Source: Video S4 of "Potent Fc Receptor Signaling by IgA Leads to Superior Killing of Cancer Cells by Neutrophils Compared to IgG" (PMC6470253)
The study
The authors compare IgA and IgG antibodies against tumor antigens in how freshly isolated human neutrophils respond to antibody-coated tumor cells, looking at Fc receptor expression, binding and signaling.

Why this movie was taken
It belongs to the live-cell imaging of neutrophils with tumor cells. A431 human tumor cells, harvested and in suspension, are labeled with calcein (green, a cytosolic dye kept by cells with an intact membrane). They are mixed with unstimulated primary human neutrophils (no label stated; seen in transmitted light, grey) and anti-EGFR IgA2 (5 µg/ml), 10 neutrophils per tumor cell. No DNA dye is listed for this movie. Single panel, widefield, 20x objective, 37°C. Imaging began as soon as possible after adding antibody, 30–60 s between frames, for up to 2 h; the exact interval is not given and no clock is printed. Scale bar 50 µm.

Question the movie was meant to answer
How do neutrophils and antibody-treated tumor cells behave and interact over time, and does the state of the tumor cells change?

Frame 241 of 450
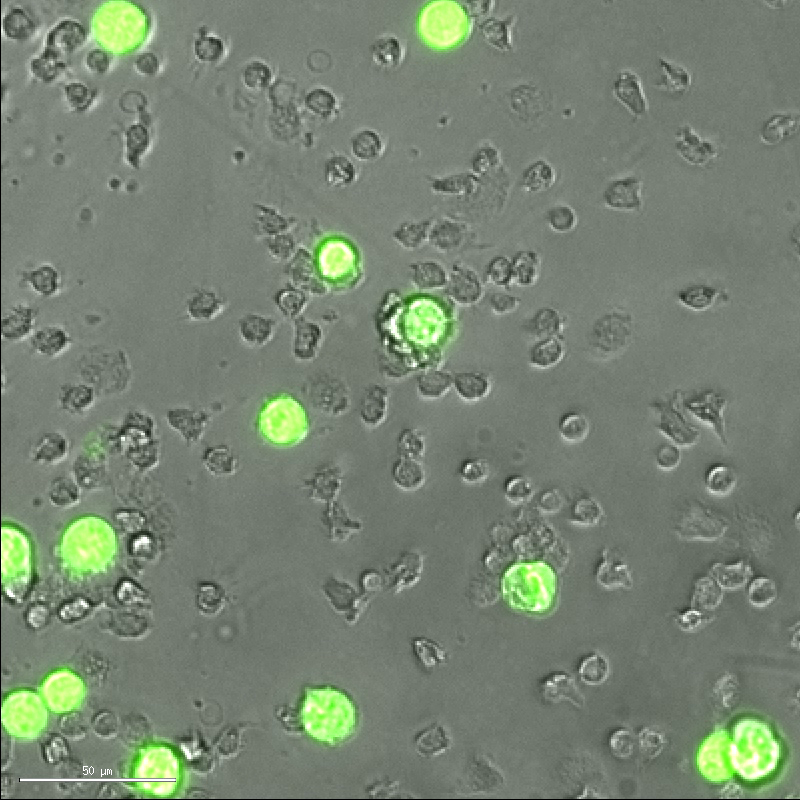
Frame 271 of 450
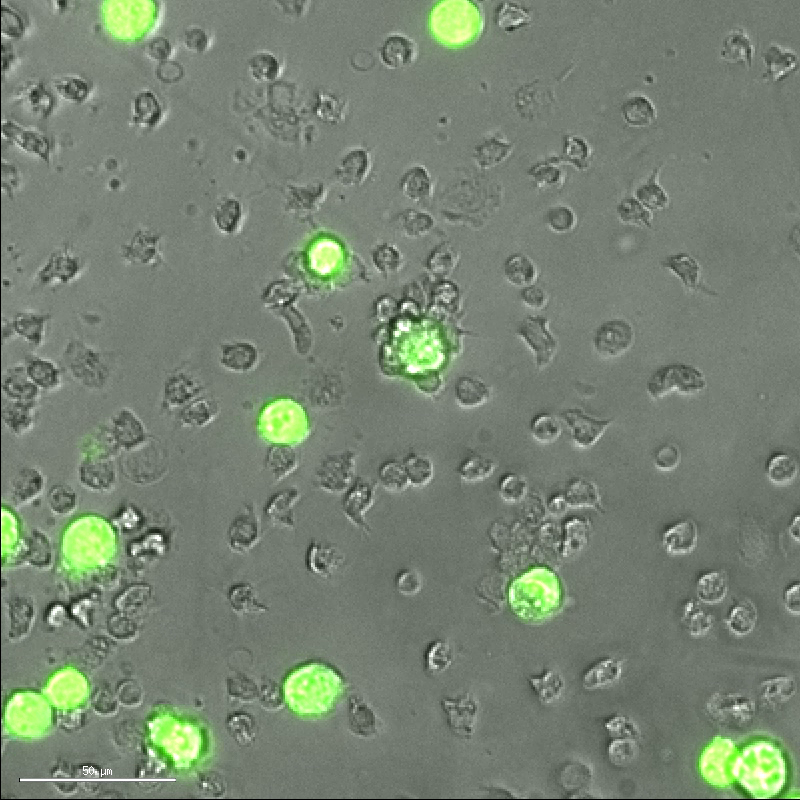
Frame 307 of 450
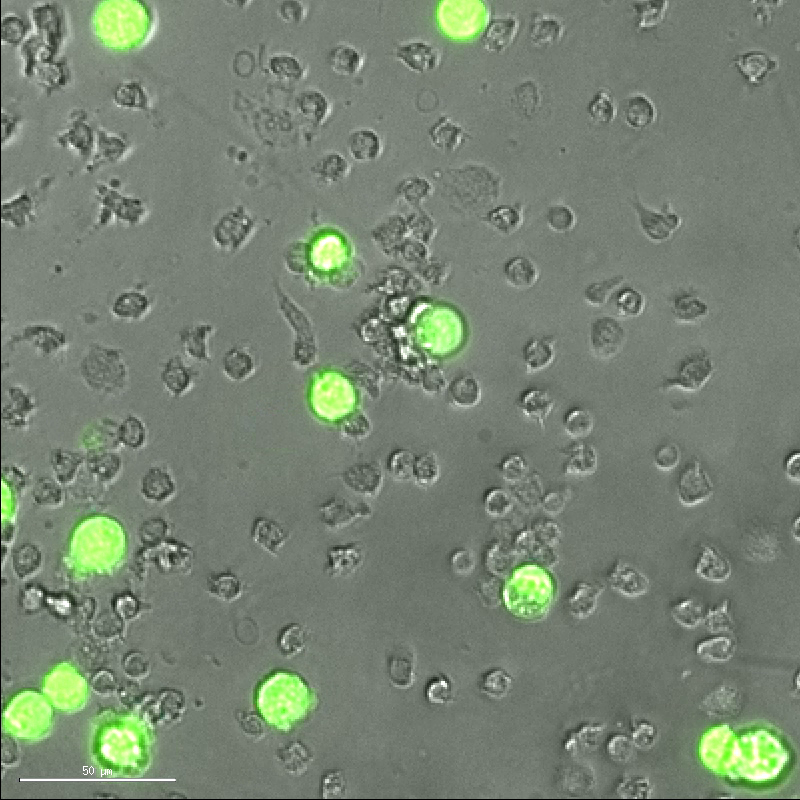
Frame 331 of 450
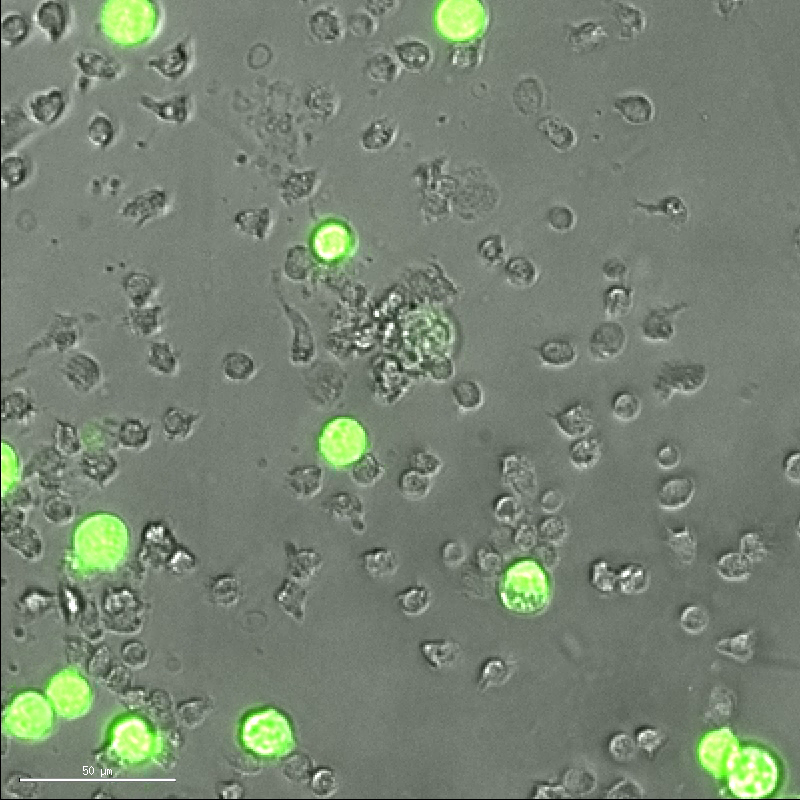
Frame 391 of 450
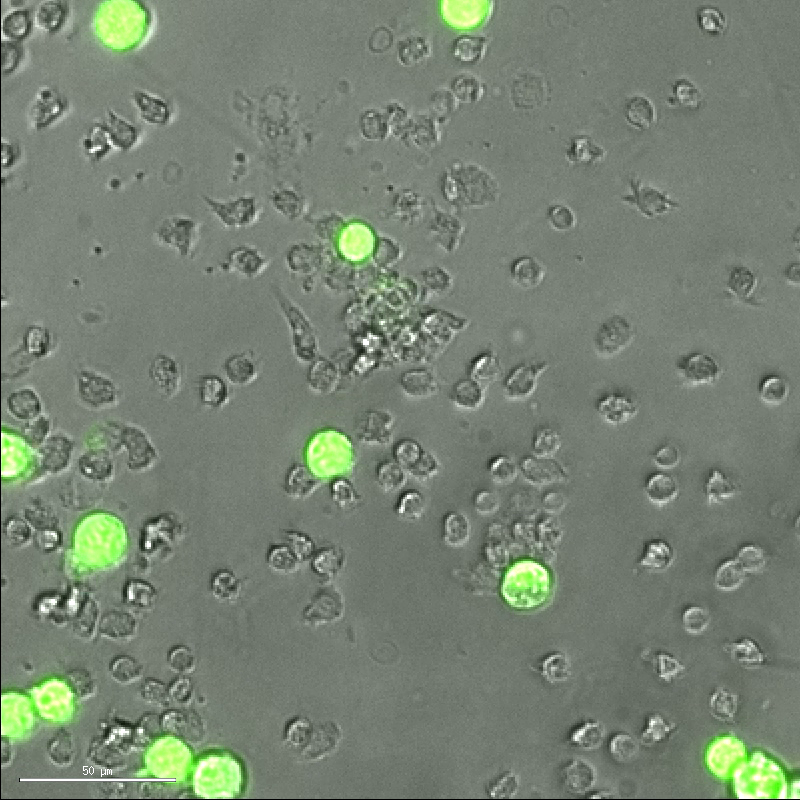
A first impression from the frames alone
The target dies after shedding its collar and rounding up, not while most wrapped. Seen: neutrophils cover most of the central target at about 267-280, and its calcein is mottled. By 305-318 they have slid to one flank, and the tumor cell is round, smooth and evenly bright. Only then is calcein mostly lost (bright at 319, patchy at 325-330, residue at 331), also on the side away from neutrophils. Inference: lethal failure may follow concentrated one-sided pulling, or accumulated damage that outlasts contact, rather than maximal coverage. Rounding could itself be an early sign, such as loss of cortical tension control or slight swelling. Established: lytic neutrophil killing through trogocytosis has been described. Only one death is seen, and the saturated display would hide an earlier slow leak.

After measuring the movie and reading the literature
Unwrapped before bursting, but unwrapping does not predict death
One antibody-coated tumor cell does burst a few minutes after its neutrophils have gathered on one side, but two other tracked cells with neutrophils on one side survived, and one attached tumor cell in another movie lost its dye while fully ringed.

The described sequence is in the pixels, for the one death in this movie. The movie holds 75 distinct images, each shown six times, and Figure S1B sets the pace at about one image per minute. The central tumor cell is largely covered by neutrophils until frame 277. They then gather on its left flank, and from 295 to 319, about five minutes, it is round with a clean free edge. Its dye disappears in two one-minute steps, 319 to 331.

That unwrapping or one-sided pulling causes death is untested here, and the counts do not favor it. Two of two survivors tracked for contact were one-sided or partly free; one went from wrapped to one-sided to round and stayed bright for about 35 more minutes. The dying cell was itself partly free near frames 55-75 without harm. Of five deaths scored in four movies, three struck round, partly free cells, one struck a fully ringed cell, and one is ambiguous. The ringed cell is adherent and bears another antigen, so for suspended cells three of three deaths do fit the first reader's order. Contact was judged by eye.

The worry that clipped green hides an earlier leak can be partly tested: red minus blue in the overlay still follows the dye where green is clipped. The cell's total falls from 97 to about 70 while wrapped, stays at 70-73 through rounding, then drops to 38 and 13. Two survivors lose 12-19% over the same time, so only a small part of the early decline is special to this cell. No leak shows in the rounded phase. Diameter shows no trend until dye leaves, then grows from about 17 to 21 um. Against this, the Video 3 cell looks larger before loss and the Video 5 cell creeps up slightly, so slight swelling beforehand is not ruled out elsewhere.

I infer that neutrophils often regroup to one flank and that the burst falls in such a period by chance or after damage built up earlier. No measurement here shows trogocytosis.

The source paper circles this exact death in Figure S1B and attributes killing to trogocytosis-like interactions; I found no account of contact geometry. Trogocytic lytic death, with membrane repair as a brake, is reviewed in PMC9319280, and accumulating sublethal damage is known for T cells in PMC8410835. The finding is a clear example of known killing. A real test needs many deaths and matched survivors, with an impermeant dye and unclipped dye images.

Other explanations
1. Concentrated one-sided pulling is lethal (about 18%). For: neutrophils are piled on one flank in 2 of 2 A431 suspension deaths. Against: 2 of 2 tracked partly free survivors and 1 ringed death in Video 1. It is not sufficient; not being necessary rests on one adherent cell.
2. Rounding is an early sign of dying, such as loss of cortical tension control or swelling (about 15%). For: roundness precedes loss in 3 of 3 suspended deaths; the Video 3 cell's dye area is larger before loss (1035 at frame 1, 1384-1447 at 67-73; 1 cell, rough area), and the Video 5 cell's fitted diameter creeps 16.0, 16.3, 16.8 um at 199-211. Against: no trend in the target before 325, and survivors are round too. A simpler reading is that cells look rounder once neutrophils stop denting and hiding them.
3. Projection or focus artefact, with neutrophils still above or below the cell (about 7%). One widefield plane cannot exclude it.
4. Photobleaching or a display change explains the final loss (<1%): neighbors keep their signal across 319-331 and the background is constant.

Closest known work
Nearest: PMC9319280 (review, passages read): neutrophil trogocytosis of opsonized cancer cells causes lytic/necrotic death (trogoptosis); mechanical force is suggested; targets can resist by exocyst-linked membrane repair. Same: killing mode. Left as new: only the order, collar thinned to one flank some minutes before the burst (3 of 5 scored deaths), with no shown link to death.
PMC6470253 (source, passages and figures seen): same death, same proposed mechanism; order not analyzed.
PMC8410835 (passages read): T cells kill by adding sublethal hits, with 1-2 h cut-offs between last perforin event and death. Same: damage accumulates and can outlast contact. Differs: T cells, perforin, apoptosis.
PMC13605220 (passages read): live imaging of IgA-driven neutrophil swarming and killing of SKBR3 under acidity; no single-death contact order in the passages read.
PMC9252436 (opened, search words gave no match): not further assessed.

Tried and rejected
Halo brightness around the clipped cell as a dye measure: it varies with height and focus (7 to 25, then 14), so not used. The scalar contact score from bright-field texture sits near 1 for most cells and counts nearby free neutrophils; it does not itself show a clean unwrapping of the target (1.00 at 277 and 307, 0.79-0.83 at 313-319), so the unwrapping rests mainly on the pictures. R-B within 35 px can include other signal and is compressed above about 60-70, so percent losses are approximate. Core R-B is lower in wrapped or lifted cells (the survivor reads 42 wrapped and 58 later), so core dips alone are not loss. One seed ('neigh321') jumped onto the target before 307; discarded. Edge circles for the survivor at 271-331 fitted poorly; ignored. Video 5 tracking failed before frame 67. Frame 61 lacks green and was left out.

